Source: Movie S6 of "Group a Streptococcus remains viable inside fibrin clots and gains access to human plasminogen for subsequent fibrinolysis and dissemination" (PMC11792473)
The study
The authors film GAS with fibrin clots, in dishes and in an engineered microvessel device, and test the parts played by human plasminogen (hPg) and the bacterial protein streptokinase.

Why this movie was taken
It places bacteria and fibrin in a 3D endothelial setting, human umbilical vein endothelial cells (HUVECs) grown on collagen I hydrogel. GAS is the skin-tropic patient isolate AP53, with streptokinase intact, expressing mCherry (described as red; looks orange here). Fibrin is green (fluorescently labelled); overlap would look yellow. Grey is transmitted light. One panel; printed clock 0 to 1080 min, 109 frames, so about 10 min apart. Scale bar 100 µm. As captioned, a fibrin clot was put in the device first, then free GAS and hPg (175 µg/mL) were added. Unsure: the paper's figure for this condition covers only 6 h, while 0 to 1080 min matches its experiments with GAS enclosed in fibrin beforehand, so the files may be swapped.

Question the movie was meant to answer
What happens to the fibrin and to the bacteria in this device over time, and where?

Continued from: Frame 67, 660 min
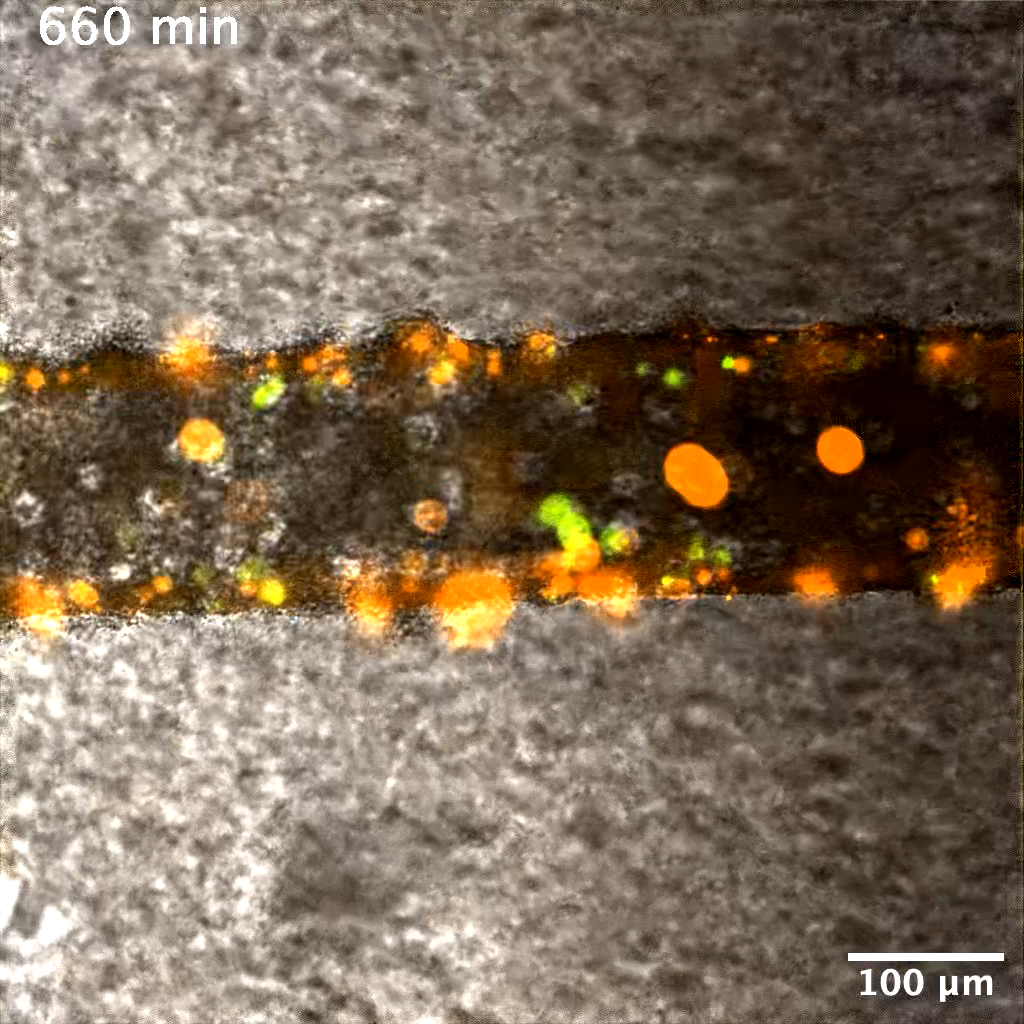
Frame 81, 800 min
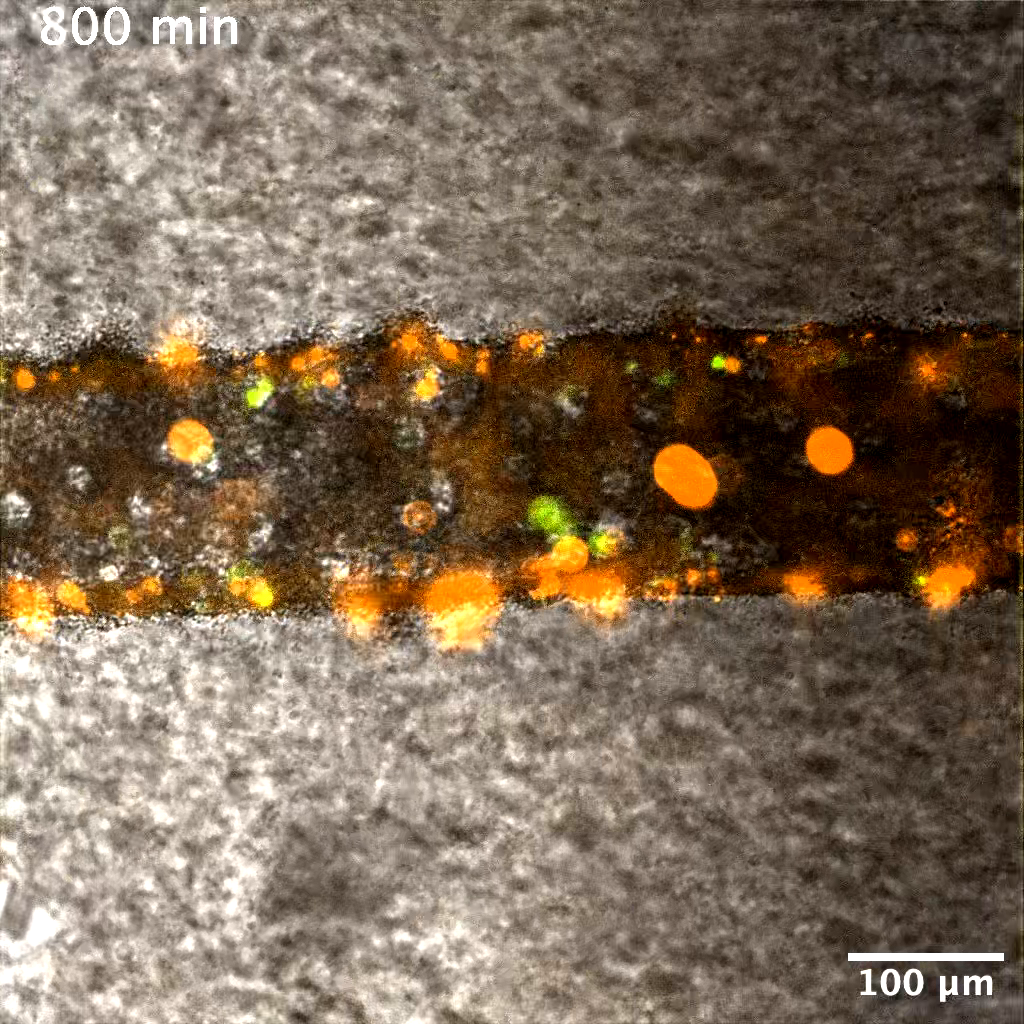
The system has settled into slow loss of its last fibrin, with no second burst of lysis. The remnant joined to a wall-side GAS cluster loses most of its connecting part, mainly after about 750 min, and its outer lobe becomes dimmer and more diffuse. Several small lumenal deposits also fade, while compact spots touching GAS near both walls persist. Residual plasmin slowly eroding dense fibrin fits this pattern; dead HUVECs probably offer little further shelter.

GAS still gains little mass in its aggregates: the large oval and round ones keep their size, so they are probably crowded or nutrient-limited. The mCherry haze strengthens only slightly in the lumen, suggesting that growth outside them is slowing. One wall aggregate takes on a rayed outline, perhaps as GAS chains extend or loosen, although focus could contribute.

Pale, granular HUVEC remains persist, with no sign of a renewed lining. Despite its loss, no mCherry front enters the collagen.

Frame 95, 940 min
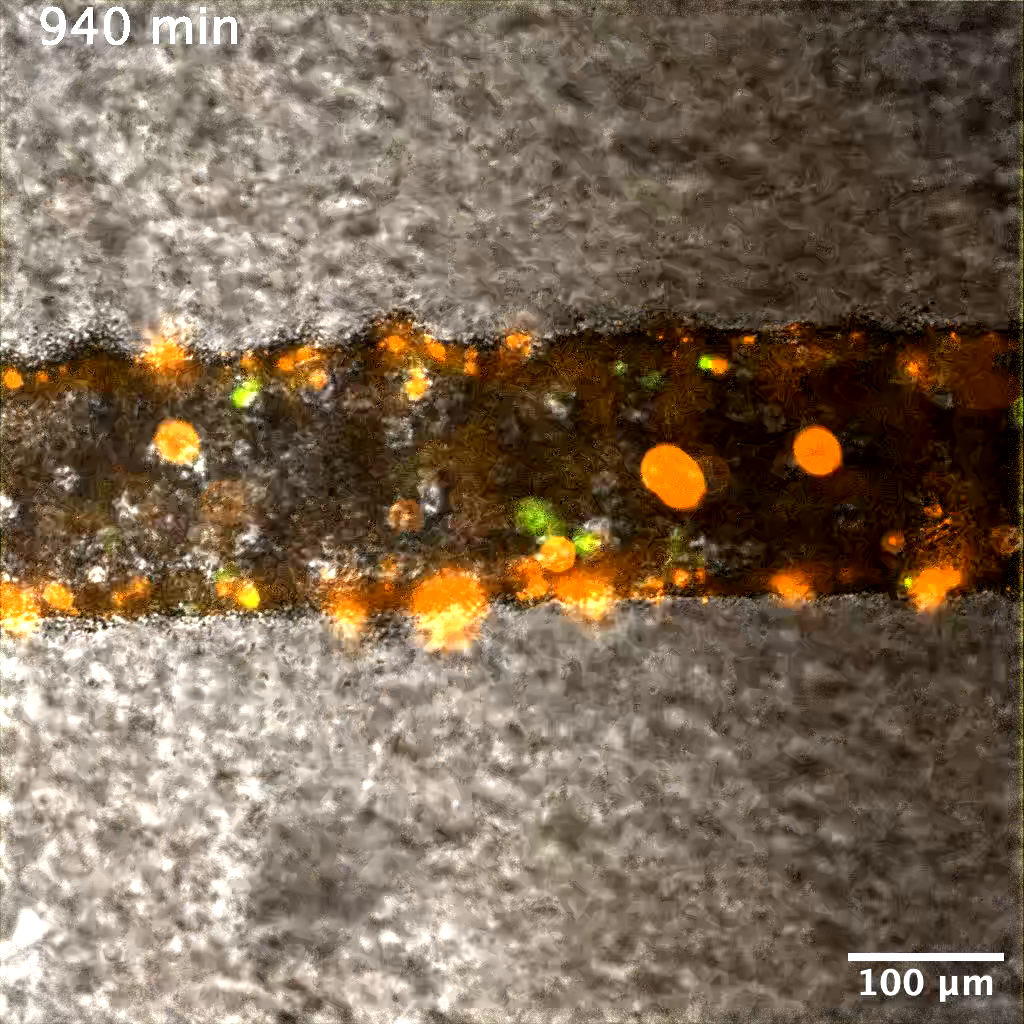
The system is close to a standstill, with both fibrinolysis and GAS growth nearly exhausted. The largest lumenal remnant becomes only slightly paler and more diffuse, and its neighbour, beside a round GAS cluster, shrinks a little; small deposits near both walls remain. Plasmin may have run short through loss of plasminogen or self-digestion, acid may slow it, or this fibrin may be unusually dense; the movie cannot choose between these. Faint fibrin specks become easier to see among HUVEC debris near one wall, perhaps loosened fragments, but they are too weak to show new deposition.

The oval and round GAS aggregates keep their size, and the mCherry haze does not clearly rise, consistent with stationary phase. mCherry is stable, so its persistence does not show that the bacteria are alive. Contents and walls shift together, so this is sample drift rather than GAS dispersal. HUVEC remains stay granular, and still no mCherry front enters the collagen.

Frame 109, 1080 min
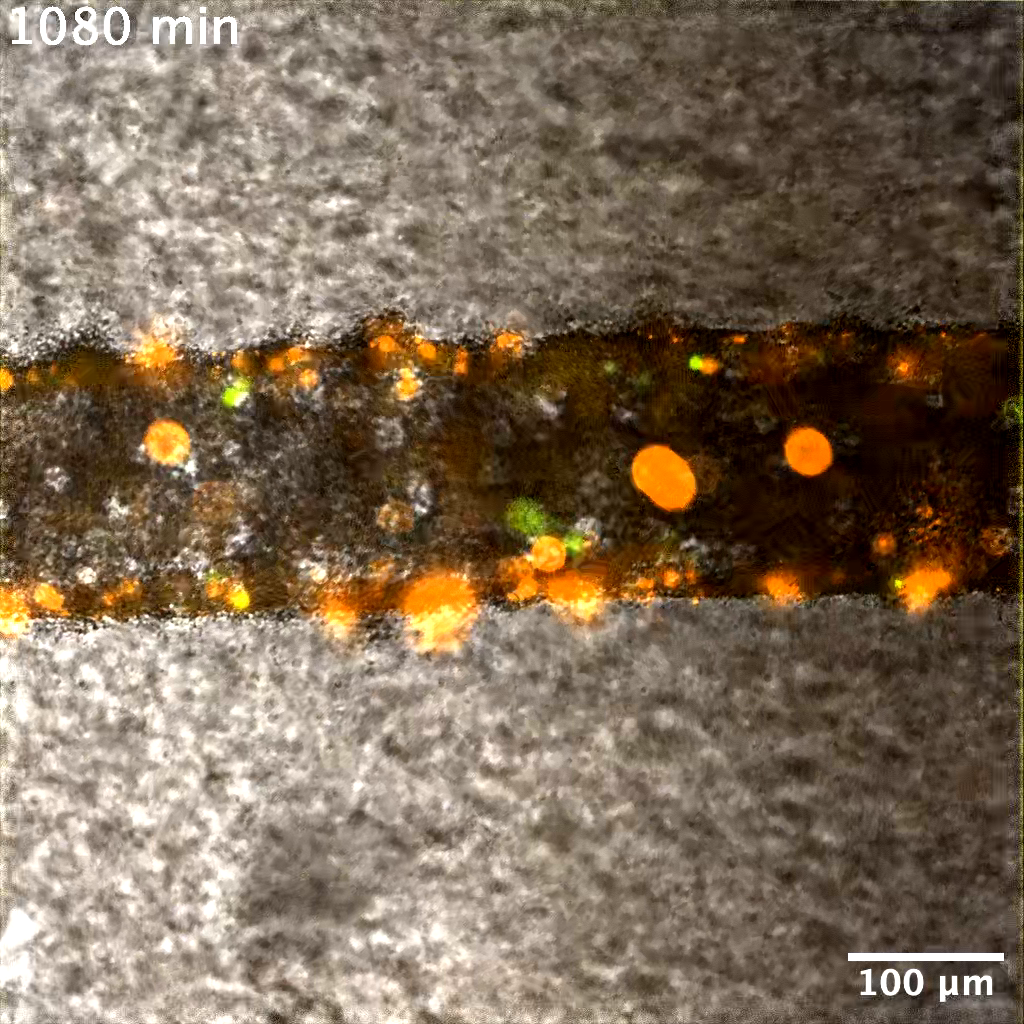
The system has reached a near-standstill: over the last 140 minutes, plasmin erodes only the thinnest fibrin and GAS adds no visible mass. The largest lumenal remnant dims slightly and its neighbour shrinks a little. The faint specks among HUVEC debris mostly fade, which argues further against new deposition. Compact deposits touching GAS near both walls persist, so being next to bacteria no longer ensures lysis. Plasmin there is probably depleted or inhibited, or the fibrin is too dense to penetrate.

GAS aggregates keep their size and places apart from a shared drift with the walls, and the mCherry haze does not rise, as expected in stationary phase, though viability remains unknown. HUVEC remains soften without any relining.

Over 18 hours, then, fibrin is largely but not completely lost, the endothelium fails afterwards, and GAS stays within the vessel, with no visible front in the collagen. Streptokinase remains the probable driver, but this movie has no control lacking streptokinase or hPg.

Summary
The vessel is a HUVEC-lined lumen in collagen, holding fibrin and GAS. In other work, streptokinase forms an activator complex with human plasminogen, and the resulting plasmin cuts fibrin. At 0 min, fibrin clumps lie along the walls and in the lumen, many packed with GAS. Until about 230 min the fibrin is compacted and moved about with almost no net loss; then roughly four fifths goes by 350 min, including GAS-poor deposits, while mCherry remains. This suggests that plasmin activity builds up and acts beyond the bacterial surface. The endothelium then fails: the walls move apart from about 350 min, HUVECs round up from about 410 min, lose contrast from about 500 min and remain as granular debris. The lumen turns grainy and dims from about 400 min, fastest around 500–560 min, and an mCherry haze is clear after about 600 min, so GAS probably multiplies outside its aggregates. From 800 to 1080 min little changes: compact fibrin remnants persist, and GAS stays in the vessel as aggregates and haze.

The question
The movie largely answers what happens and where. Fibrin is mostly lost from walls and lumen, as the 200 and 480 min frames show, but a few deposits survive to 1080 min. GAS outlasts the fibrin and stays mainly in wall and lumenal aggregates, with haze along both walls and in the lumen. No mCherry front enters the collagen, although blur at the curved walls could hide shallow entry. The cause is not shown here, but a companion dish movie captioned as the SK strain with hPg keeps its fibrin for 10 h, and AP53 lacking streptokinase failed to dissolve clots in earlier work (PMC8230121), so streptokinase-driven plasmin is the best explanation. A device without bacteria, streptokinase or hPg is still missing. The possible file swap stays open: the two companion devices captioned as fibrin-trapped GAS also run to 1080 min, so clock length does not decide it. They show far less mCherry at the start and lose their fibrin much later, at about 900–950 and 1000–1060 min. The loss by about 6 h here would fit free GAS, but a larger bacterial load would also speed it.

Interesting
1. The vessel narrows slightly, from about 150 to 145 µm between 60 and 300 min, then widens to about 165 µm by 520 min and little more afterwards. The collagen on both sides moves in and then about 10 µm apart, so this is mechanical and not just focus. Loss of endothelial tension as plasmin or death detaches HUVECs is the likely cause; both companion vessels also widen late, around their fibrin loss. Confidence: moderate to high for the widening, moderate for the cause. Test: z-stacks, and HUVEC-free, contractility-inhibited or plasmin-inhibited vessels.

2. Lumenal GAS clusters turn from irregular or small into smooth spheres and ovals, then nearly stop growing: the central one gains about 30% in area by 200 min and only about 10% more by 1080 min. Adhesive or capsule-bound chains might be growing under confinement. The shape change is clear; its cause is a guess. Test: capsule and adhesion mutants, growth reporters and viability dyes.

3. Some compact fibrin survives beside GAS, including spots on or in rounded HUVECs at 480 min. Uptake, dense crosslinking or exhausted plasmin could protect it. Persistence is clear, shelter uncertain. Test: membrane-labelled HUVECs, a plasmin activity probe, and late hPg addition.

